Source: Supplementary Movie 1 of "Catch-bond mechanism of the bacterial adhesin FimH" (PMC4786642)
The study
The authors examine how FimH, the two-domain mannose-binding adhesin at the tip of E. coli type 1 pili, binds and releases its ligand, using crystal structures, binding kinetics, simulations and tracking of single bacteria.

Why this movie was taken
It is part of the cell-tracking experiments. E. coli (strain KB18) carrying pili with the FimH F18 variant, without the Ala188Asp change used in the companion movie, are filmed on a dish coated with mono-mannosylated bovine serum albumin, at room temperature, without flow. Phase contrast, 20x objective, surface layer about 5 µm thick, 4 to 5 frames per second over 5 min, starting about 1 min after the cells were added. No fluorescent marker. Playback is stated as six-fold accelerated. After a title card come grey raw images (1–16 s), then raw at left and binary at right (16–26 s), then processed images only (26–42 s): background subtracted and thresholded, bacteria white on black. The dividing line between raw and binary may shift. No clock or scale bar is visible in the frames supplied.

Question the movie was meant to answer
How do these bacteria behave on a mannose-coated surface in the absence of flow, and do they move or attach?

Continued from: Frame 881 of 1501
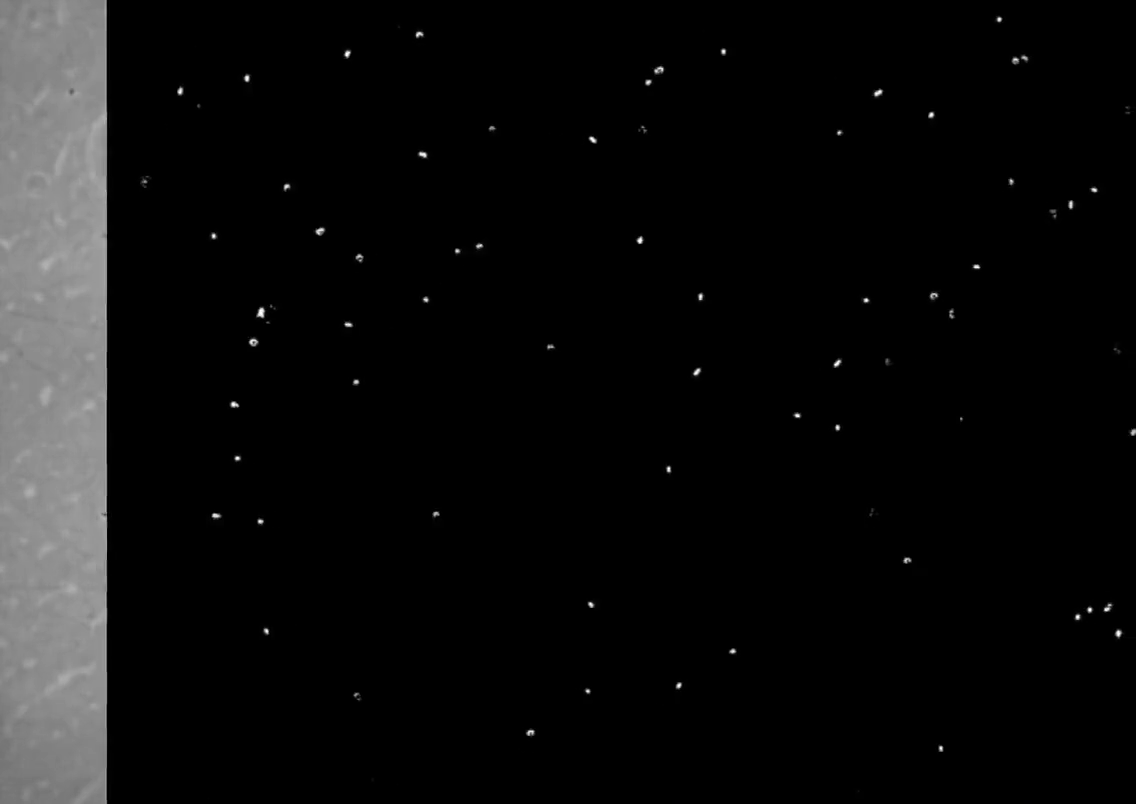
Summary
E. coli reaches the mannosylated dish through FimH at its pilus tips. Other work shows that docking of FimH's pilin domain keeps the lectin domain in a low-affinity form, and that pull separates the domains and prolongs the bond (PMC3091844). Without flow, little load was expected.

After the title card, raw views (frames 405–652) showed about 70 cells near the surface. Most swam along curved paths at about two body lengths per half second. Over a dozen others lingered near their sites, mostly wandering as slow diffusion or loose tethers would allow. Two were held tightly. One near the right edge left just after frame 505. Another arrived at about frame 525, stayed within a fraction of a body length while pivoting, and swam off at about frame 810, after roughly 50 s of real time. Thresholded views (frames 655–881) and the processed-only ending (to frame 1469) showed the same mixture at constant density, with a few more tight holds of about 10–20 s. Real times assume six-fold playback and could be up to half as long again.

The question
Most bacteria keep swimming over the mannose; a few attach for seconds to a minute and then leave. Attached cells do not accumulate: density stays level from frame 655 to the end, and only about 13% of positions in the processed ending are still occupied 100 movie frames (about 17 s) later.

The companion film of the Ala188Asp variant, which favours the separated-domain state, differs clearly. About 43% of its positions are still occupied after the same delay, and over twenty cells are held tightly, many until the end and with little pivoting, against three here. That supports weak, short-lived unloaded FimH binding as the reason these cells stay mobile. It is one field per variant, with about half as many cells in the companion, and neither film shows bonds, domain states or how much sticking is nonspecific.

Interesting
First, a held cell can remain motile. The cell between the upper ring patterns moved in, slowed, pivoted in place for roughly 50 s and swam away in the same plane. I am confident of the sequence, not that FimH held it. Flagellar thrust might load the bonds, yet it did not keep the cell there. Soluble mannoside, FimH-null cells and labelled pili would test this.

Second, the central cell stays near its site from frame 403 to beyond the thresholded part, turning and flickering. Its displacement levels off at about a body length over 5–30 s, whereas free diffusion should keep growing, so a flexible tether or repeated rebinding is likely. Confidence is moderate. Faster, higher-magnification imaging with and without mannoside could distinguish these; a paralysed-flagella mutant would show whether the motor drives the wobble.

Third, many lingering cells are probably not bound. Their displacement keeps growing with time, much as for non-swimming cells diffusing near a wall, so staying in view is a poor measure of attachment. Confidence is moderate. Tracking a non-motile strain on mannosylated and plain albumin would set the baseline.

